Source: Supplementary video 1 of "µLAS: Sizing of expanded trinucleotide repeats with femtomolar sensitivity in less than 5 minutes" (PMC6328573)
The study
The authors build a chip, µLAS, with two identical side-by-side channels, each with a funnel-shaped constriction, and test it for sizing DNA fragments, including amplified trinucleotide repeats from patients. DNA in a viscoelastic polymer (PVP) buffer is carried towards the constriction by pressure-driven flow, while an electric field pulls it the opposite way. Both channels receive the same pressure and voltage.

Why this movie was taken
It belongs to the basic description and calibration of the chip. No cells are present: the sample is purified DNA stained with YOPRO-1, so grey-level brightness reports DNA. The upper and lower channels are shown together. Probably both hold a 100 bp DNA ladder; the text also cites the video where the lower channel holds three PCR fragments, so its content is unsure. Wide-field fluorescence, 10X objective. The printed clock runs from 00:00 to 00:39 (apparently min:s), 200 frames, about 0.2 s apart. In the matching figure the field is applied at 0 s. The scale bar length is not stated for the movie.

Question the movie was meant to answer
How does the DNA fluorescence in each channel change over time and position under opposing flow and electric field, and how do the two channels compare?

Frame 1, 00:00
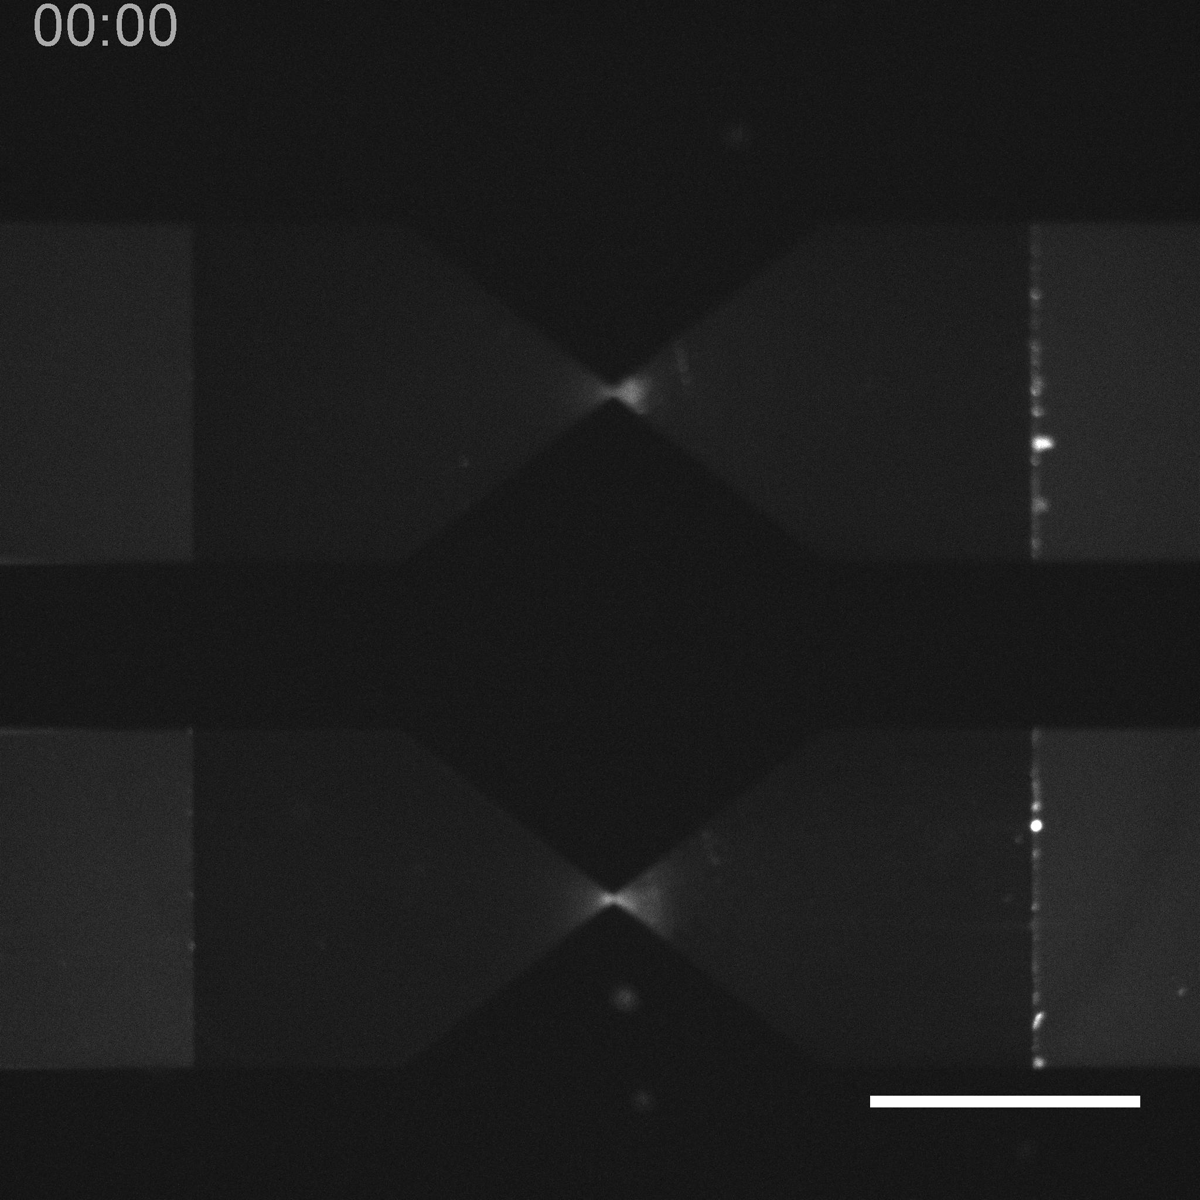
The system is purified DNA stained with YOPRO-1 in two parallel channels, each narrowing to a tight throat. Pressure carries the DNA toward the throat while the electric field pulls this negatively charged polymer back. In earlier work on such PVP solutions, the opposing forces also push DNA sideways toward the walls, where flow is slow and electrophoresis can win. Flow and field both intensify as the funnel narrows, and longer molecules feel a stronger sideways force. Fragments should therefore stall and concentrate at size-dependent positions, the longest farthest upstream and the shortest nearest the throat. The experiment asks how this build-up proceeds, and whether the twin channels match.

DNA is still sparse, but it does not look uniform: both throats already glow, more broadly on the side facing the particle-lined edge, and a very faint oblique streak lies farther out in each funnel. Some concentration has probably begun, or DNA remains from an earlier run; stray dye or stuck material could also contribute. The asymmetry suggests that this side is upstream, as would particles caught at its edge, but flow itself is not visible. The outer reservoirs look brighter probably because they are deeper, not richer in DNA. The channels look similar, with no clear ladder yet.

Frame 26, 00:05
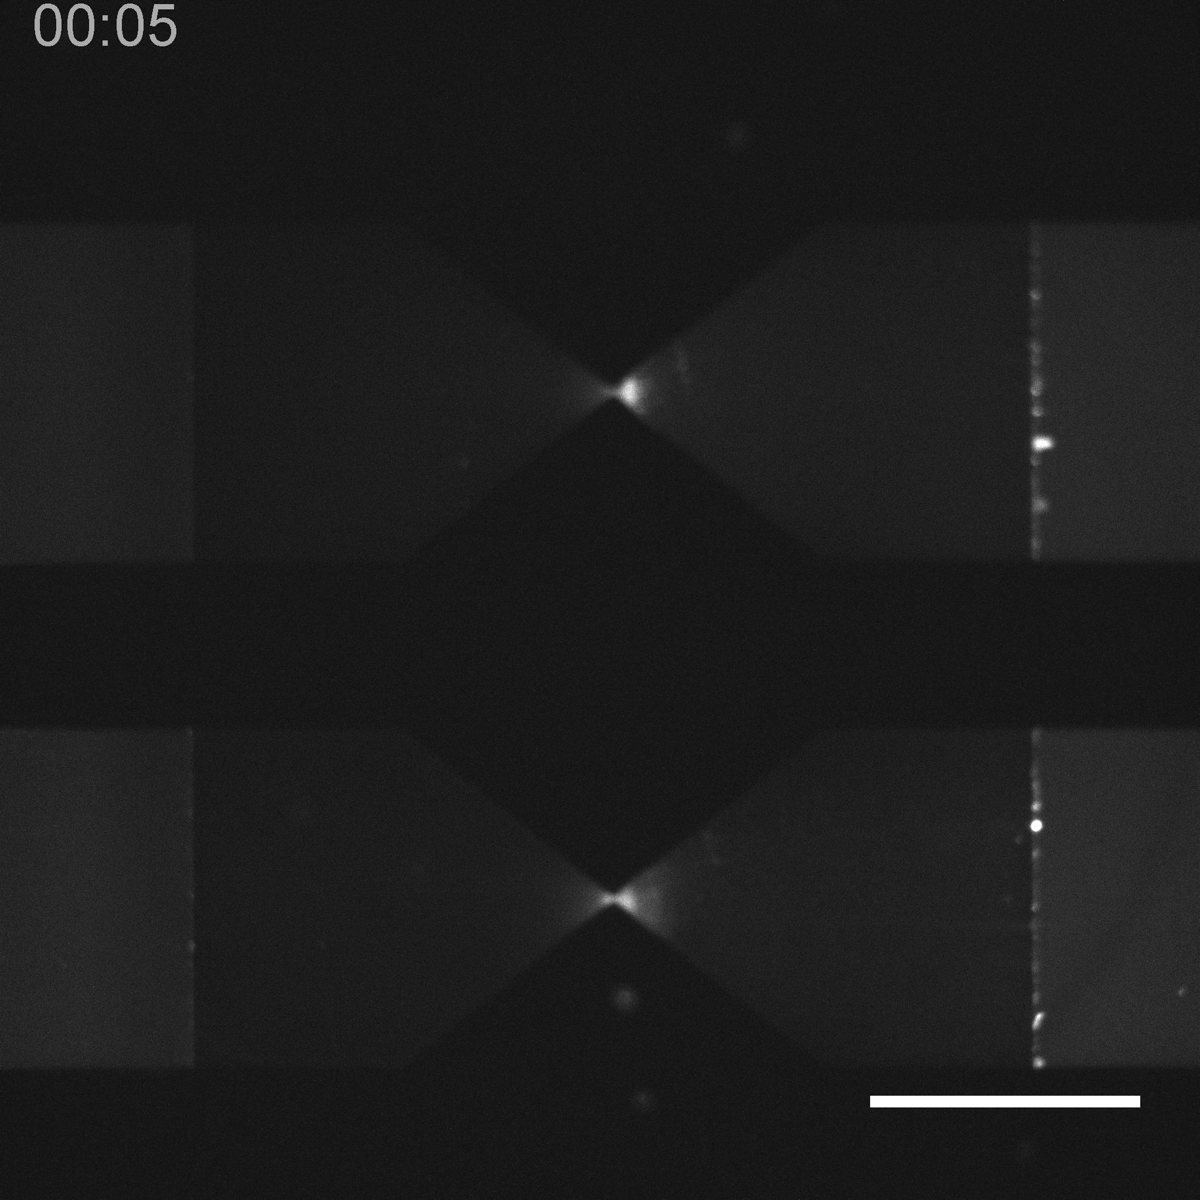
DNA is now being held back just upstream of the throats: electrophoresis probably cancels flow there, so incoming molecules pile up instead of passing through. For about 3.5 s nothing changes; then both throats brighten together. The upper one sharpens into a compact spot on the particle-lined side, while the lower one gains more modestly.

At the same moment each opposite reservoir begins to lose DNA. The depletion starts at the reservoir's edge nearest the throat and sweeps away from it as a sharp front, at nearly the same speed in both channels. This shows the flow itself: liquid runs from the particle-lined side through the throat, and the liquid now leaving carries much less stained DNA. Most of the reservoir signal was therefore DNA in transit, although greater depth still makes it brighter than the channel. The abrupt shared start suggests that the field took effect about 3.5 s into the clock rather than that build-up needed seconds to show.

The unequal brightening may reflect different DNA content, losses or forces; the frames cannot tell which. The faint oblique streaks stay put, so they are more likely stuck material than early bands.

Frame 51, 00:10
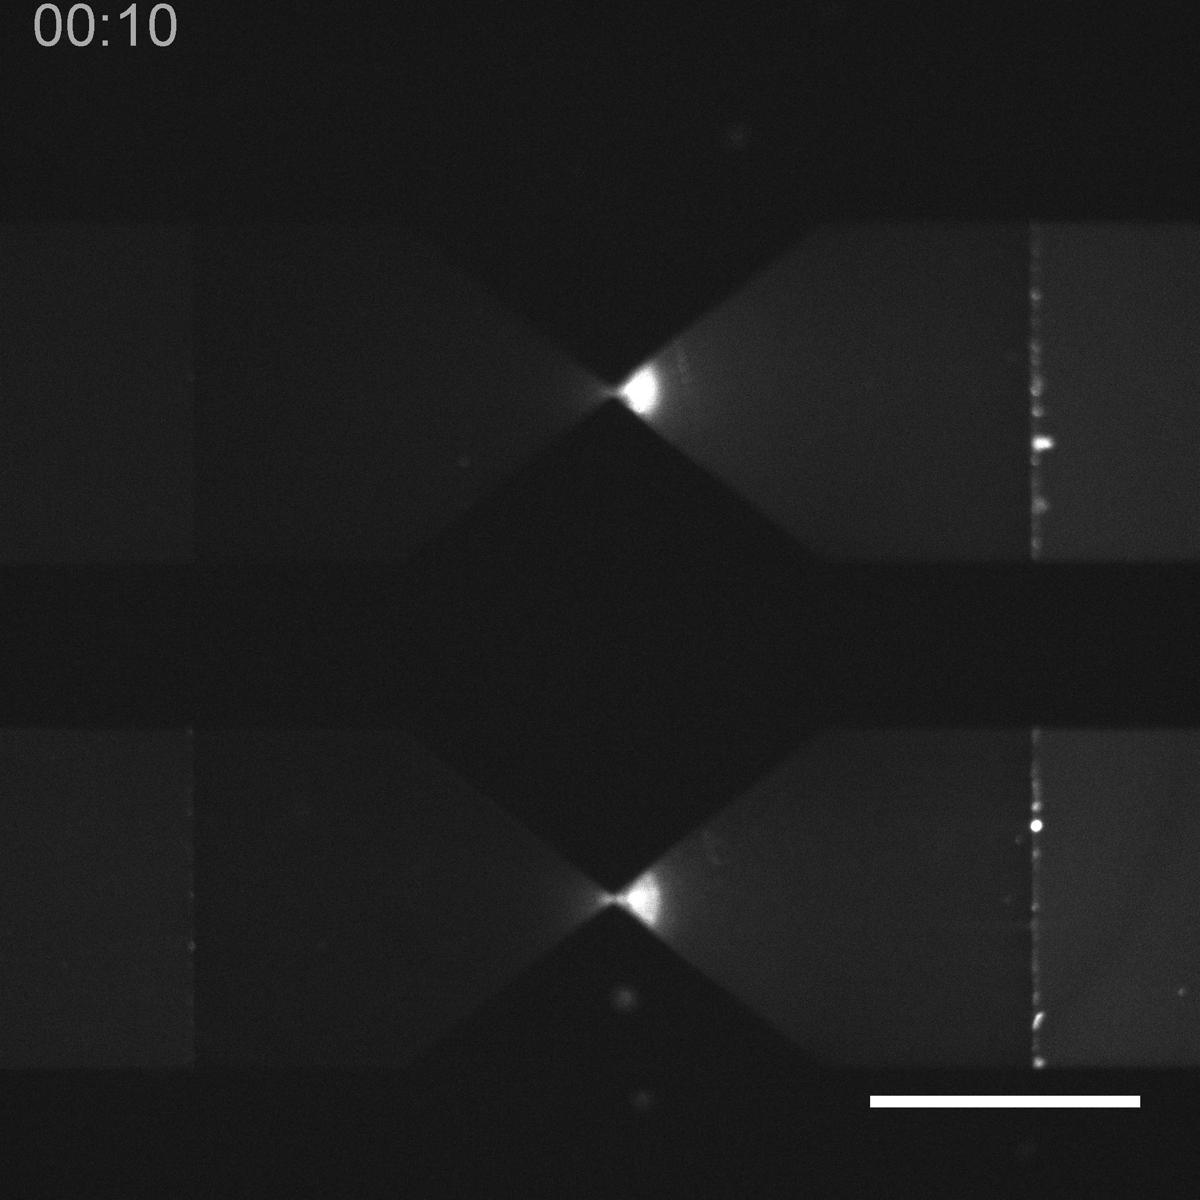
Each funnel is now trapping DNA faster than it loses it, so the pile-up has grown from a spot at the throat into a cap that spans the funnel almost wall to wall. Its upstream edge keeps advancing through the interval and forms an arc at about the same distance from the throat in both channels. Such an arc is expected where flow and field vary with distance from the throat, so the matching reach suggests similar forces in the twin channels.

Both channels began to fill together, but the upper one gains about a fifth more fluorescence. The reservoir feeding it is no brighter than the lower one, so a richer supply is not supported; less leakage, faster delivery or uneven illumination remain possible. The glow just past the lower throat is as bright as before trapping began, so it is more likely stuck DNA or background than fragments slipping through. Both downstream reservoirs fade further, which supports retention upstream.

The outward growth probably reflects longer fragments settling farther upstream, but the field or flow could still be changing. Both caps are partly saturated, the upper one much more, which could hide separate bands; no ladder is resolved.

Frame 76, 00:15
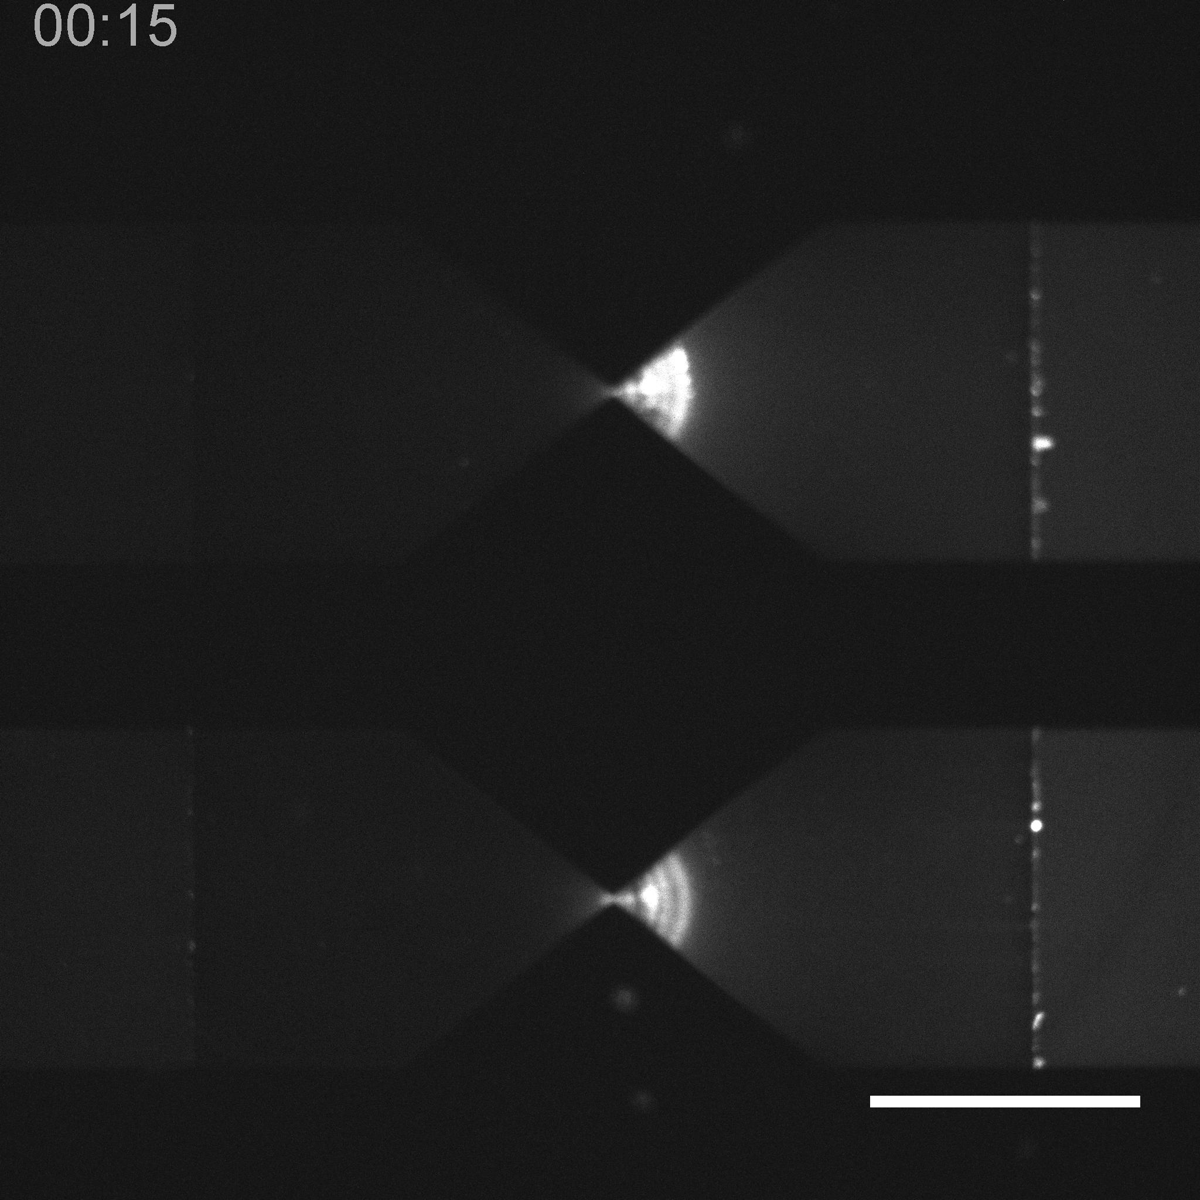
The DNA is now sorting by size as well as concentrating. In the lower channel the single cap splits, from about 13 s, into a compact spot near the throat and at least two nested arcs farther upstream. In µLAS the outermost arc should hold the longest fragments, though nothing here identifies sizes. Few bands would suit either three PCR products or part of a ladder.

The upper cap shows an outer arc about a second later, but its interior stays patchy and saturated. Its front brightens into beads near one wall as it reaches the faint streak that has been stuck there since the start, so stuck material probably snags passing DNA. A heavier accumulation and local flow instability could also blur its bands.

Both leading edges keep moving upstream and still match, strengthening the case for equal forces. The fragments have not reached fixed balance points, perhaps because field or flow is still changing, or because migration to those points is slow.

Both downstream reservoirs dim a little further, consistent with continued retention.

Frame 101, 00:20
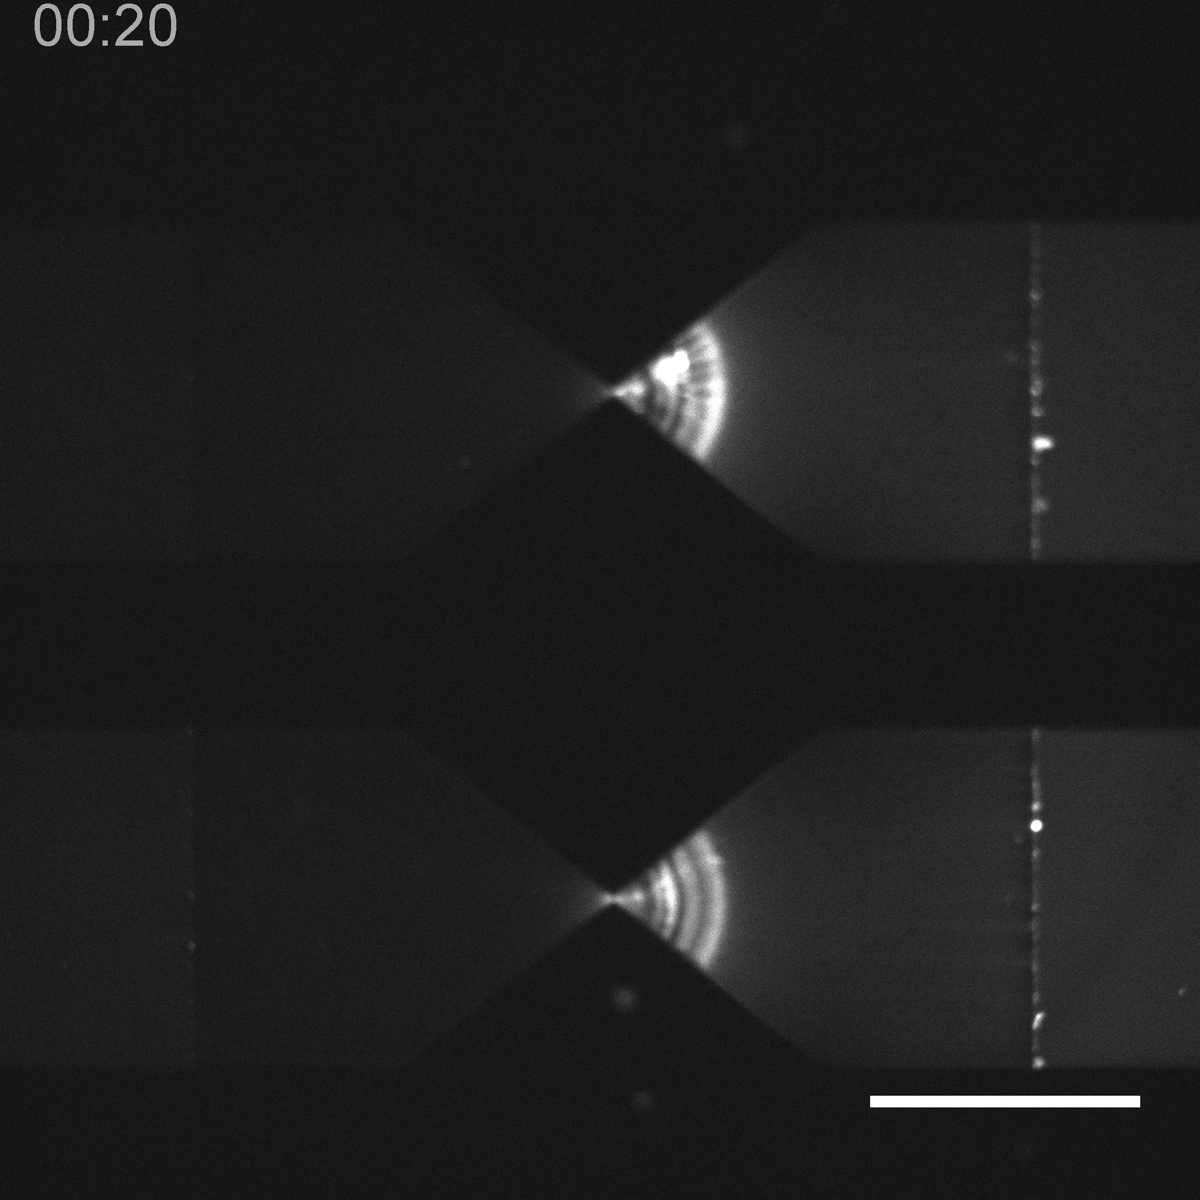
Size sorting now extends through both funnels: as the DNA spreads upstream, its single crowded pile separates into a series of populations. In the lower channel, the compact spot has opened into an arc, giving at least three nested arcs plus a smaller glow at the throat. This makes three PCR products alone less likely and favours a ladder, though the bands cannot be sized here.

The upper DNA now forms similar arcs, so its earlier blur was partly crowding. One saturated clump persists against a single wall, over the streak of stuck material seen from the start, and in the lower channel a bright spot appears on the front exactly as it crosses the stuck mark there. DNA is therefore probably snagging on these marks. Radial spokes cross the upper outer arcs at fairly even spacing. Those nearest the clump may be wakes of the snag; the rest cut across bands too, and could come from local flow or field instability in concentrated DNA.

Both outer edges advance by the same distance, a little faster than before, so the twin channels still match in force balance. With whole sets of bands moving outward, the balance itself is probably still shifting, or slow migration toward it continues.

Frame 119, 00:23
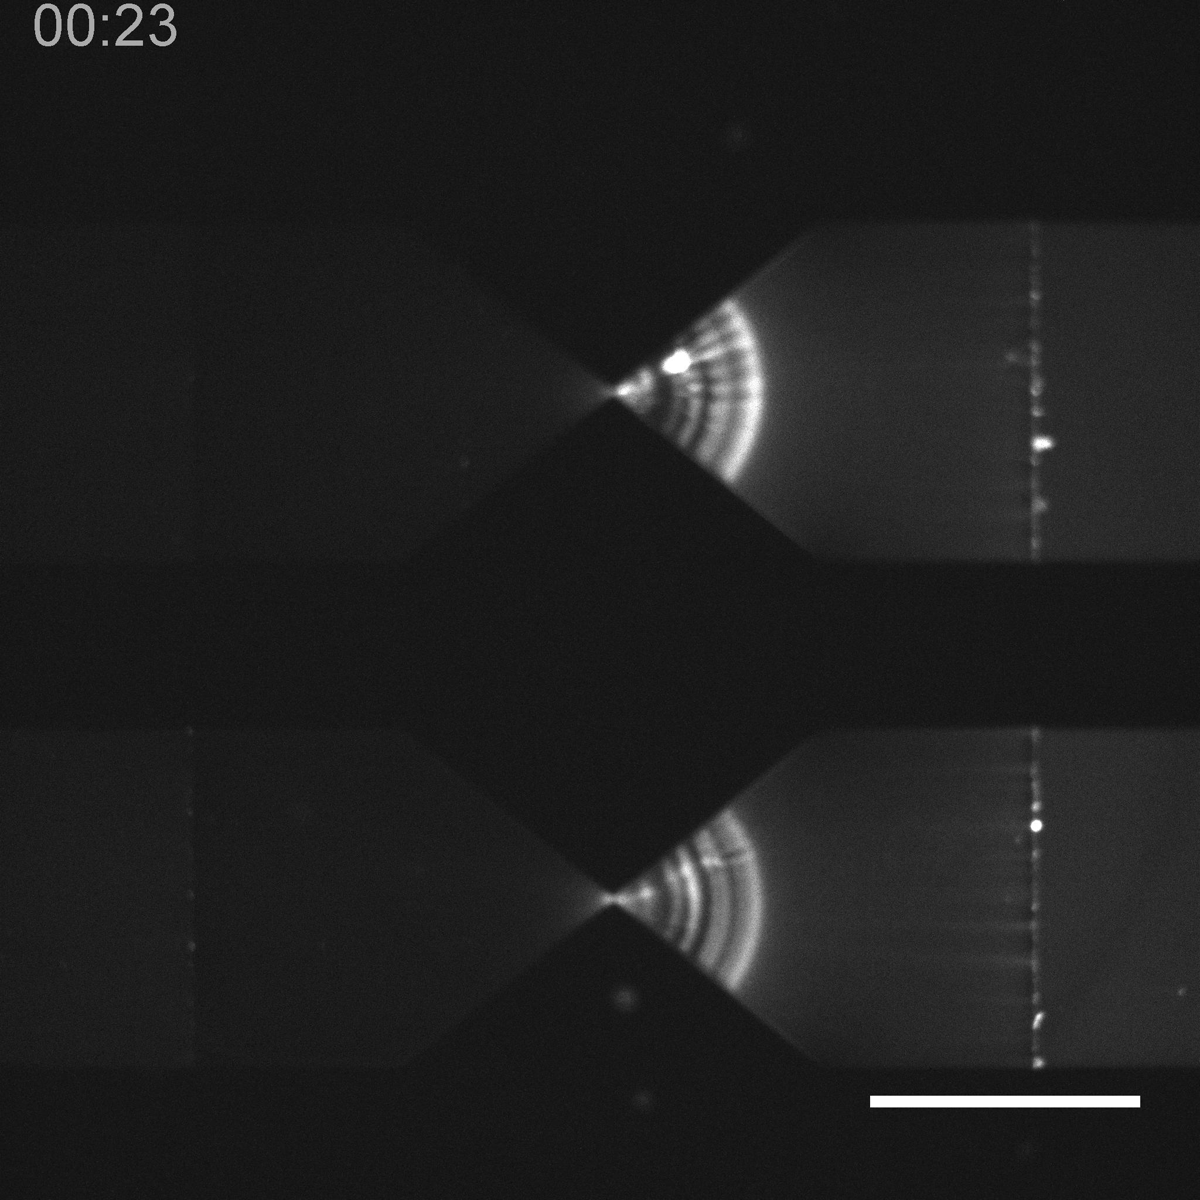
The size-sorted DNA keeps travelling upstream, and the spaces between populations widen as the longer fragments stay ahead of the shorter ones. The outer front is now about a third farther from the throat, level in both channels and advancing faster than before, so their force balance still matches and has not reached a fixed position. The lower channel now shows at least four arcs, further favouring a ladder over three PCR products alone. Its brightest inner arc holds more DNA than its neighbours; many commercial ladders contain such an enriched rung, but that identity is a guess.

The saturated clump in the upper channel shrinks and shifts only slightly over the stuck streak while the arcs travel outward past it, so it is probably snagged DNA, not a size class. In the lower channel a short radial streak starts at the stuck mark and crosses the outer arcs, and the second arc brightens where it now meets that mark. An obstacle that snags DNA and leaves a wake fits this better than free instability.

The particle-lined edge begins to brighten in both channels, and faint streaks lengthen from it toward the throat. Incoming DNA is probably catching there and trailing downstream.

